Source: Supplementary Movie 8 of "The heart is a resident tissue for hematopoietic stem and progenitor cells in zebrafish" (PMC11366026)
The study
The authors ask whether the endocardium, the inner lining of the heart, can produce or hold blood stem and progenitor cells in zebrafish embryos and larvae. Among other things they test two adhesion molecules, the receptor Integrin alpha4 (itga4) and its ligand Vcam1 (vcam1b), using mutants and morpholino knockdowns.

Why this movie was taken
It belongs to a set of heartbeat recordings of control, itga4 mutant and vcam1b mutant embryos, made to check the general condition of the heart. This one is a homozygous vcam1b mutant (vcam1b-/-). It is a single grey brightfield view with no fluorescent marker; the black side bars are only padding. The control recording is described as taken with a 20x objective; the same is likely here but not stated. Age, frame rate and scale are not given for this movie, and no structures are labelled in the frames.

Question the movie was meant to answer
How does the heart beat in an embryo lacking vcam1b, and does its beating differ from that of a control?

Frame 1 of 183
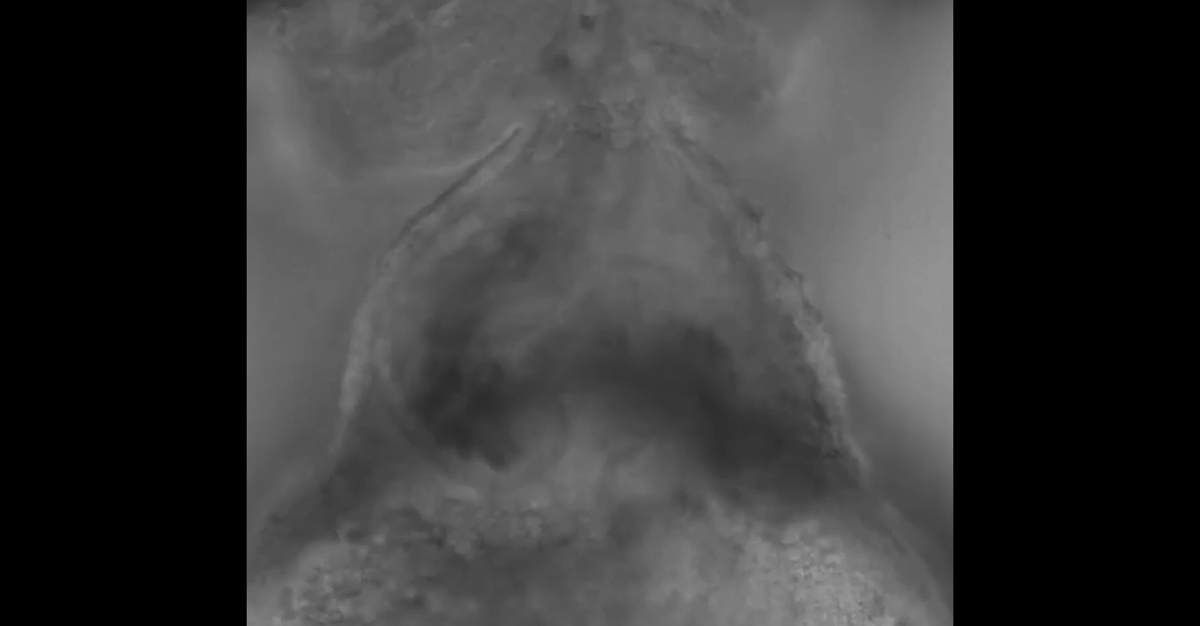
This is the heart of a living zebrafish embryo lacking vcam1b, apparently seen from the ventral side, in the pericardial cavity between the head and the granular yolk. Normally, pacemaker cells at the inflow start each beat. The atrium contracts first, conduction pauses at the atrioventricular canal, and the ventricle then ejects blood through the outflow tract (PMC7914448). Myocardium supplies the force, and the endocardium lines the lumen in direct contact with blood.

Vcam1 on a cell surface binds integrin alpha4 on its partner. In the zebrafish tail niche, Vcam1-bearing macrophages use this pair to help retain blood stem cells (PMC8636127), and in mouse its loss disrupts the epicardium and myocardium. The recording therefore asks whether the mutant heart still pumps, since weak flow could itself disturb blood cells in the endocardium.

The heart has formed and appears to hold blood: dense, light-absorbing material, probably packed red cells, fills a curved compartment on one side, and another dense region lies beside it over an arched band. If the view is not mirrored, the first is probably ventricle and the second atrium, but the chamber borders are too soft to be sure. The band itself runs out to both yolk corners, so its flanks are probably thick tissue behind the heart and not blood. The pericardial wall spans a roomy cavity, though without a control or scale I cannot call it oedema. One frame cannot give contraction phase, rate or rhythm.

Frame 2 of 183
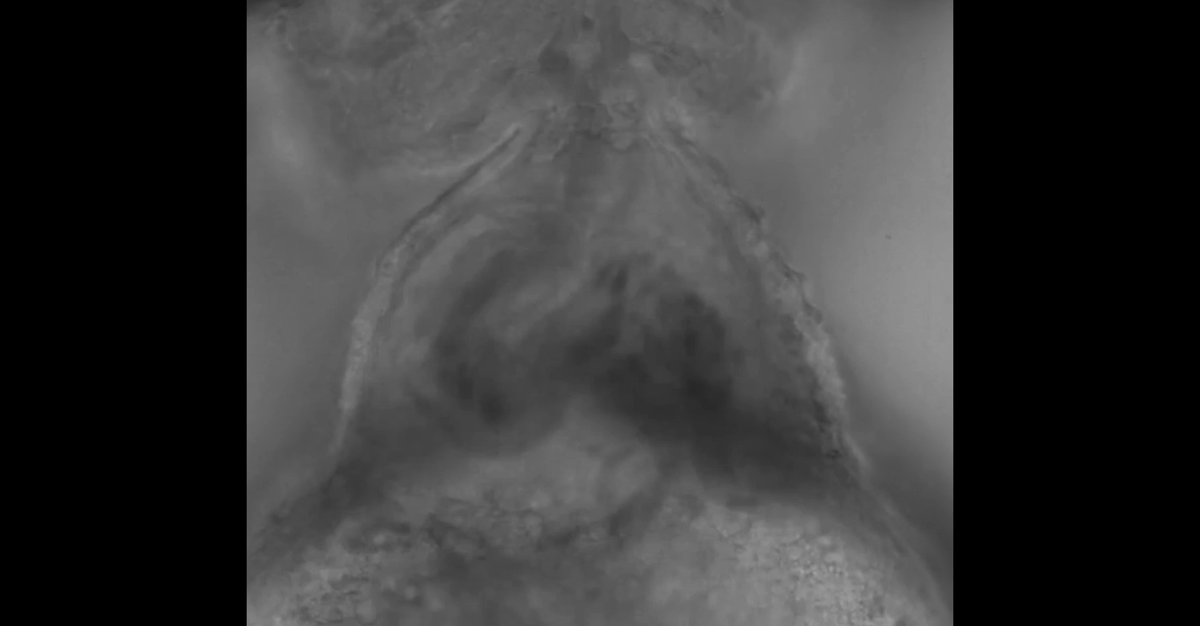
The mutant heart is beating, and its two chambers change in opposite directions. The probable ventricle has shrunk and lost much of its blood: its outer wall has drawn away from the pericardial wall, and the dense red-cell mass filling it has thinned to a paler lumen with a few dark patches. Meanwhile the probable atrium has become fuller, its blood now bulging toward the head. The pericardial wall and yolk barely move, so this is the heart itself and not a shift of the embryo.

The simplest reading is ventricular systole: calcium entry and release drive myocardial shortening, which ejects blood, while the relaxed atrium refills from the inflow veins. Some ventricular blood could instead be leaking back through the atrioventricular canal, since no valve or flow direction is resolved. This reciprocal change supports the earlier chamber assignment. It shows that contraction persists without vcam1b, but not yet whether rate or output is normal.

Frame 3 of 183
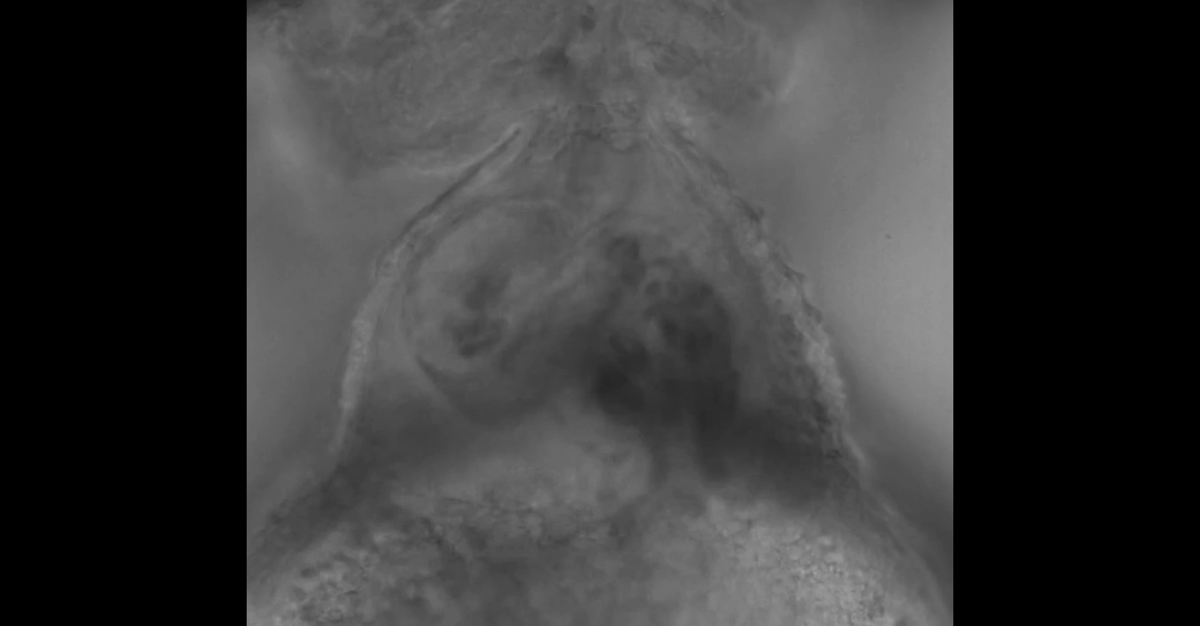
The ventricle now looks close to end-systole. Its remaining blood has drawn in from a broad curved band to a few small central pockets, with a wide pale zone between them and the rounded outer border. That is what shortening myocardium should produce: because muscle volume is conserved, the wall thickens inward and the endocardium-lined lumen closes down. Part of the pale zone could instead be cell-poor plasma or wall outside the focal plane.

The atrium remains full and has rounded up, with its blood resolving into clumps and what may be single red cells. Sharper detail in both chambers fits slower motion near the turning point between ventricular contraction and relaxation, though the unknown frame interval means these frames may not sample one beat continuously. The blood path along the yolk has also changed shape, probably as inflow enters the atrium. The mutant ventricle therefore empties substantially, but forward ejection and valve competence remain unresolved.

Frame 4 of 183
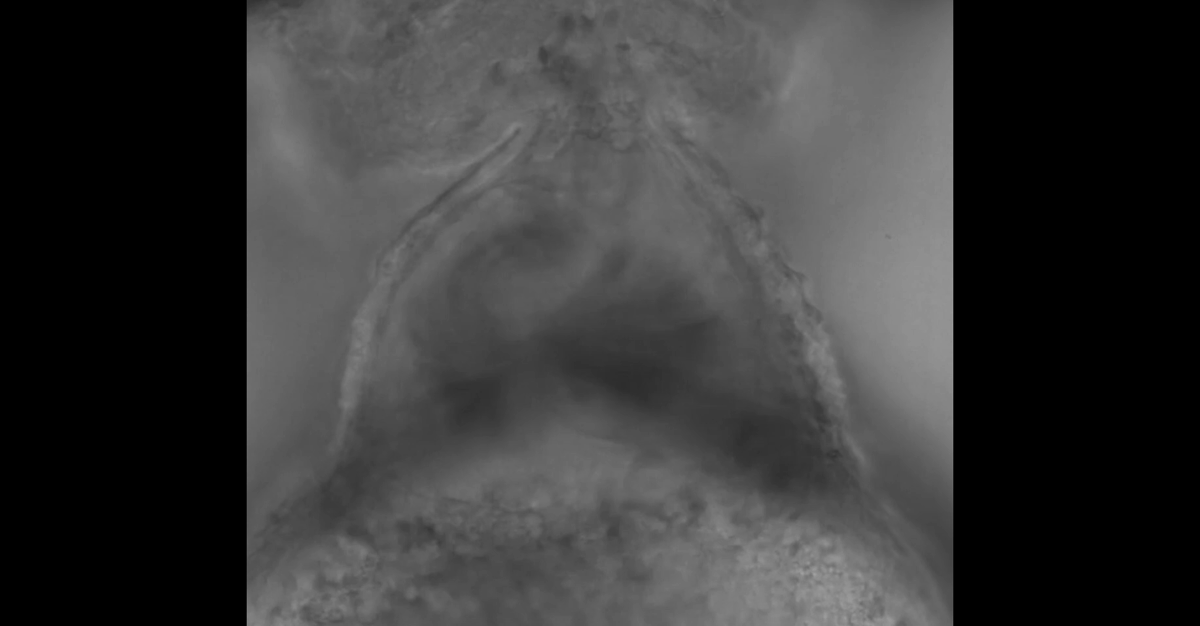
The heart has reversed phase: the ventricle is relaxing and refilling while the atrium empties. The ventricular wall has moved back out toward the pericardial wall, and the few central blood pockets have given way to a curved band of blood along the outer side, with a dense patch near the yolk. The atrium has lost its rounded bulge and clumped contents, leaving a flatter, slanting band of blood that reaches toward the ventricle. This fits atrial systole pushing blood across the atrioventricular canal into relaxed ventricular myocardium. Both chambers are smeared, consistent with fast wall and blood movement.

More small dark oval bodies now appear headward of the heart, lying along paths that fork from the midline to either side. They were not there one frame ago, so they are probably red cells in the outflow vessels and not pigment, which supports some forward ejection.

The ventricle is still less full than in the first frame and at an earlier point in its cycle, so one beat lasts longer than three frames. Alternating chamber filling persists without vcam1b.

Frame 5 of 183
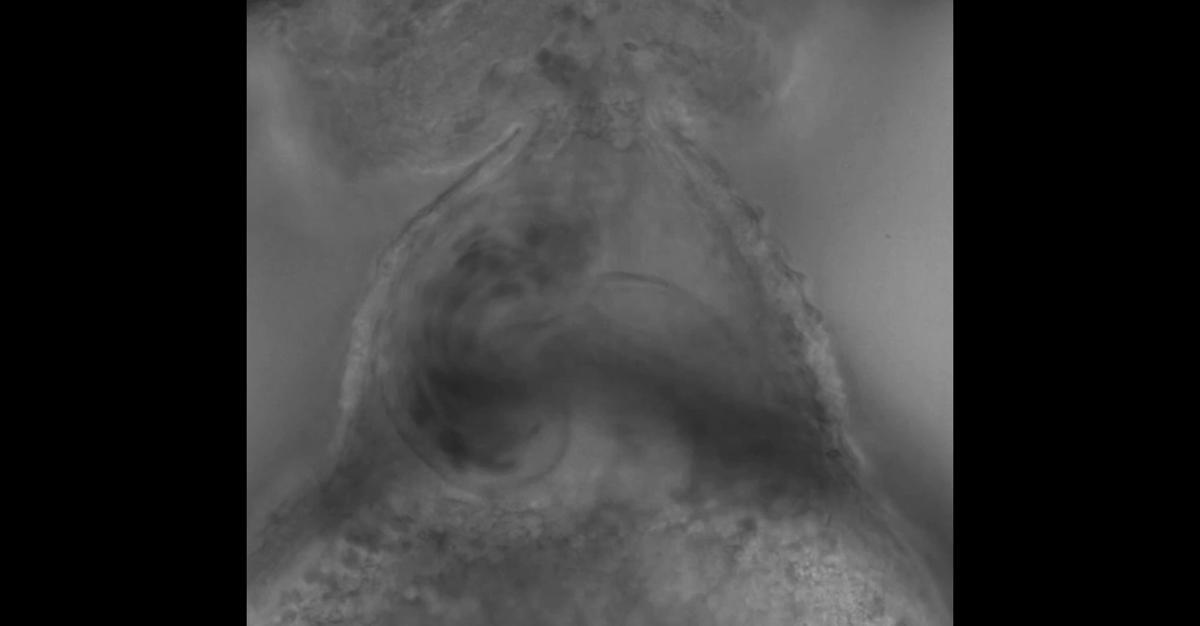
The ventricle is now near the end of filling, and the atrium has largely delivered its blood. The ventricular wall has rounded out toward the pericardial wall and yolk, and its lumen holds dense red-cell streams that curve along the outer side and hook round the yolkward end. Relaxed myocardium is probably being stretched by atrial inflow, with blood turning along the chamber's curvature, though some streaks could be folds or early trabeculae. The pale rim between the blood and the sharp outer outline is probably myocardium and endocardium, perhaps with cell-poor plasma. Its sharpness fits a brief slowing before systole.

The atrium has lost the dense blood nearest the ventricle. A fine arched line, probably atrial wall, now borders a paler region. The dark band that remains beneath it, out to the pericardial flank, has stayed much the same through filling and emptying, so most of it is probably tissue behind the heart and not retained blood.

This state matches the first frame better than frame 4 did, so the apparent cycle is about four frames. The mutant ventricle refills well, but normal output is unproven.

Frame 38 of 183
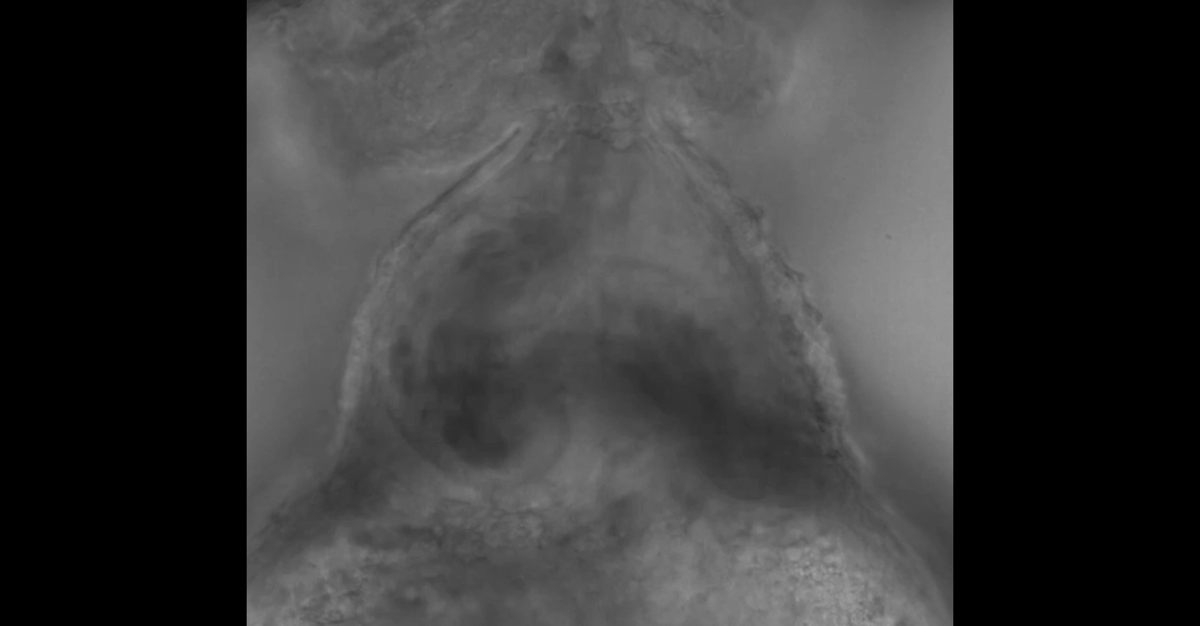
The mutant heart keeps the same two-chamber cycle about nine beats later, and it is now probably in early ventricular systole. The ventricle still holds a large blood mass, but its contents are smeared and thinning toward the head end, while the relaxing atrium has regained dense blood along its arch. A faint smeared streak leads from the ventricle's head end along the midline, as expected if blood is entering the outflow tract.

The small bodies headward of the heart appear and shift with the beat inside forked midline vessels, and some are oval like single red cells. Together with the midline streak, this supports forward ejection, though leak back into the atrium remains possible.

The beat repeats about every 4.1 frames with one atrial emptying per ventricular filling, and no beat is dropped, since a missed one would leave a gap of about eight frames. Atrioventricular coupling therefore appears intact. The pericardial cavity has not visibly enlarged. Loss of vcam1b has not stopped pumping, but differences from control cannot be judged.

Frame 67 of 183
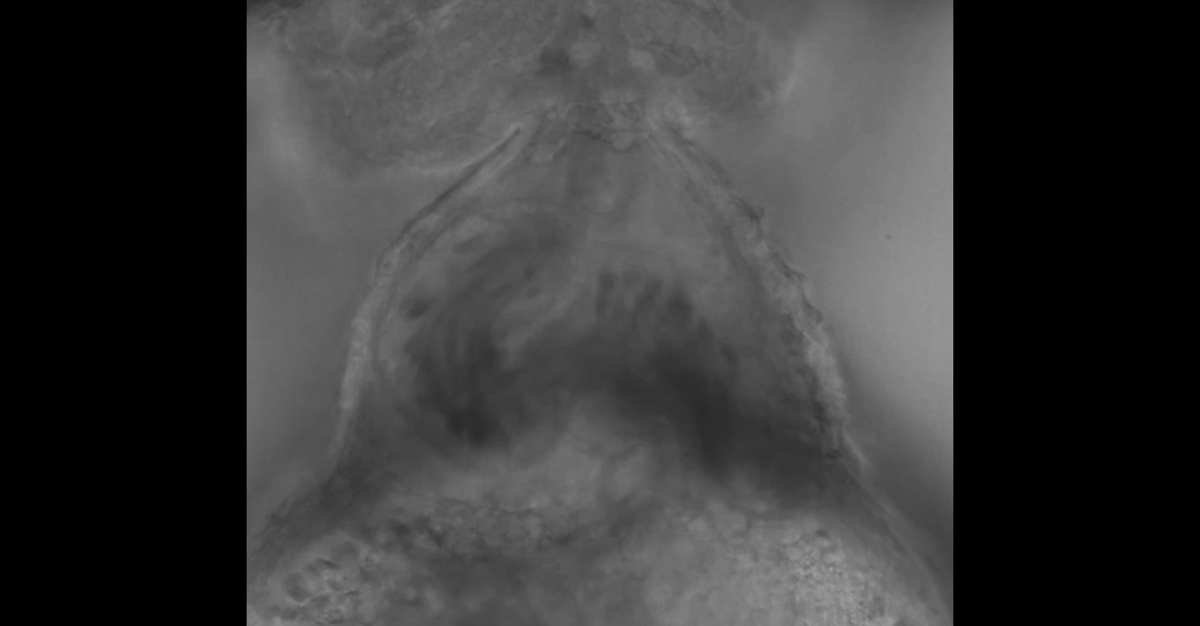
The vcam1b mutant heart is still pumping in the same two-chamber sequence, caught here slightly further into ventricular systole than in the last note. The ventricle's yolkward end has pulled headward and its blood is thinning, while dense blood spreads into the relaxing atrium, where finger-like streaks are probably red cells smeared along their path during filling.

The beat still takes about four frames, perhaps slightly more: ventricle empties, atrium reaches its fullest, then atrial blood crosses into a relaxed ventricle that rounds out again. In the latest beat the ventricle went from contracted to full within one frame as the atrium discharged, whereas its emptying just before was spread over about two frames. Filling is therefore brisker than ejection, which suits a thin-walled atrium pushing blood into a relaxed chamber and a ventricle working against the arteries. Red-cell-like bodies headward of the heart become most obvious after ejection and fade by the next systole, which strengthens the case for pulsed forward flow, though not against some valve leak.

No dilation, stalled blood or lasting loss of atrioventricular coupling is evident. Vcam1b is therefore not needed for coordinated beating over this stretch; rate and output still need the control.

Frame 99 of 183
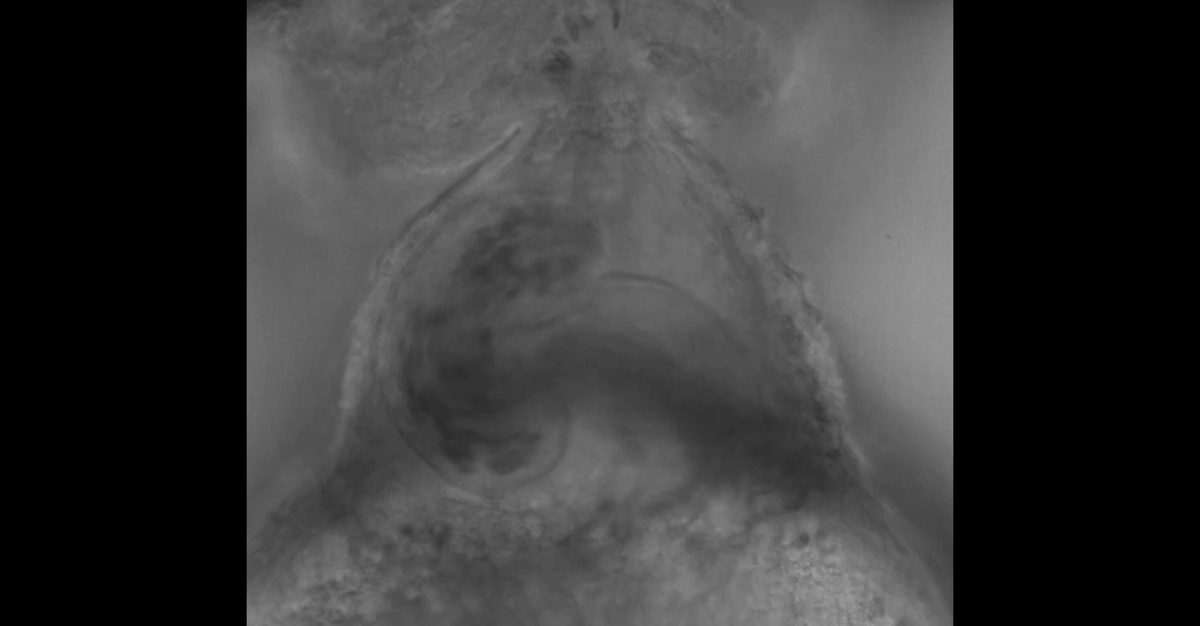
The mutant ventricle is at end-diastole, filled by the atrial contraction just before it. Red cells pack both its head and yolkward ends, surrounded by a thin, smooth pale wall, and the atrium has drawn down to a paler chamber under its fine arched wall. Two frames earlier the ventricle was still small and the atrium packed, and one frame earlier the atrium still held more than half of its blood. Atrial contraction therefore probably supplies much of ventricular filling; in other zebrafish embryos too it sends fast flow into the ventricle late in diastole (PMC9203006). Paler gaps in the ventricular blood may be early trabecular ridges.

Filling and shape resemble those in frame 5, so I see no progressive dilation or loss of contraction. The beat has averaged 4.1 frames since the start with none dropped, although changes in timing smaller than about one frame would be hidden by the sampling.

Single elongated bodies headward of the heart are sharp now but smear in systole, as fast flow would blur red cells. That supports pulsed ejection, but valve leak and any difference from control remain untested.

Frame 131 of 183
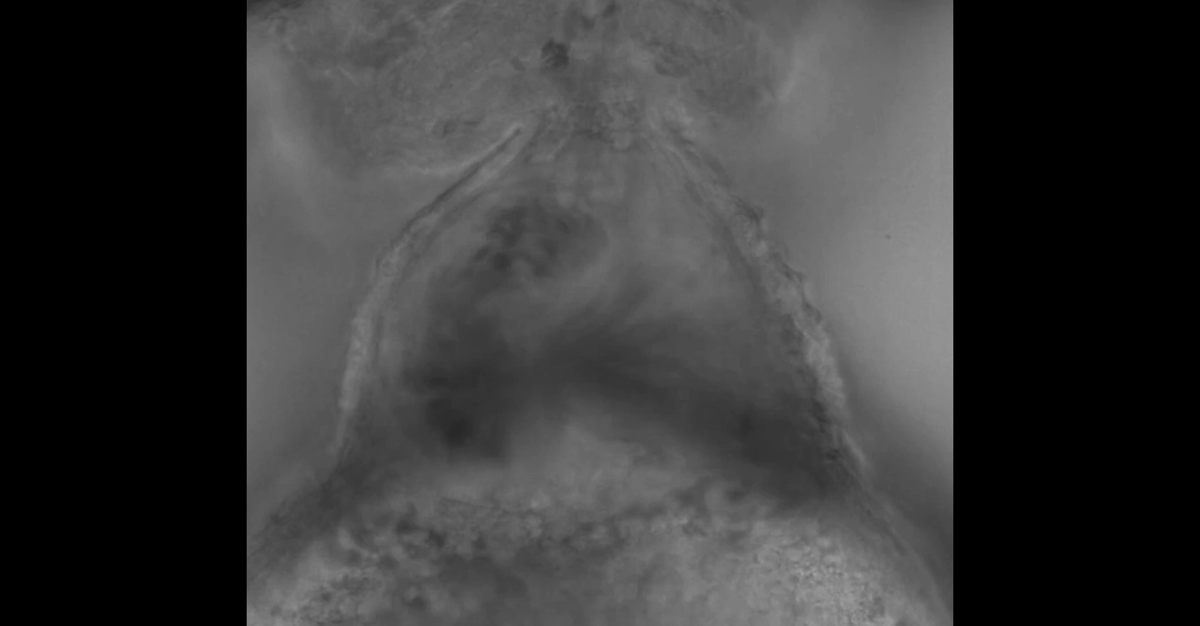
The mutant heart is still pumping, and is caught here in late atrial systole, with the ventricle most of the way through filling. Converging smears across the atrium point toward the atrioventricular canal, as expected if shortening atrial muscle is driving blood into a relaxed ventricle. Red cells near the ventricle's head end are almost individually resolved, while blood at its yolkward end is blurred. Inflow and outward wall movement are therefore probably fastest there, with blood near the outflow slower.

In the beat just completed, the ventricle filled, contracted to a small lumen and refilled, and the atrium reached its fullest as the ventricle emptied. The one-to-one sequence and deep ventricular emptying are unchanged, with no visible dilation or trapped blood.

This filling came slightly under four frames after the last, while the average since the start is still 4.1. Such a small difference is within what sampling a beat only four times would produce, so it need not be a real change in rhythm. Sustained function without vcam1b is clear, but equality with control is not.

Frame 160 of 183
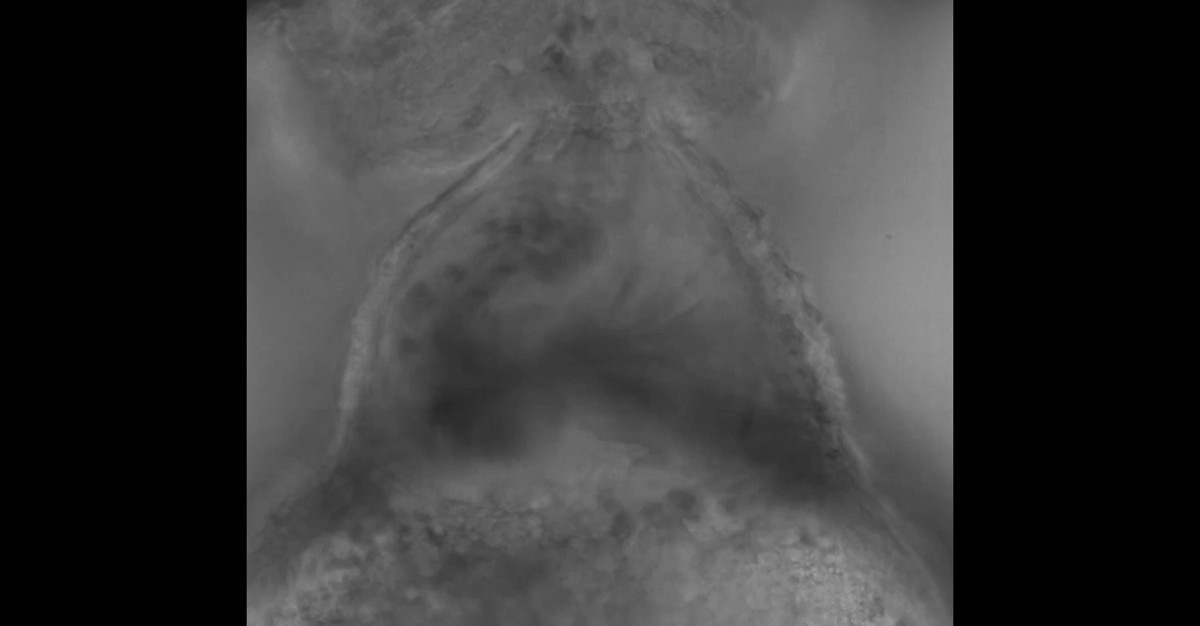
The vcam1b mutant heart is again in atrial systole, pushing blood into a relaxing ventricle much as it did 29 frames ago, and its pumping shows no sign of decline. Separate red cells line the ventricle's outer curvature while its yolkward end stays smeared, so incoming blood probably moves fast near the atrioventricular canal and slower along the far wall.

In the latest beat, the full ventricle lost most of its blood within one frame and was still small in the next, with the atrium packed. The atrium then largely discharged in a single frame. Ejection and filling are therefore both brisk, separated by a contracted phase.

This beat lasted slightly over four frames, since the ventricle is a little less filled than four frames earlier. The short beat in my last note thus looks like small variation or uneven sampling, not sustained acceleration. Dark bodies at the yolk margin may be red cells returning toward the inflow. Rate, valve leak and any difference from control remain unresolved.

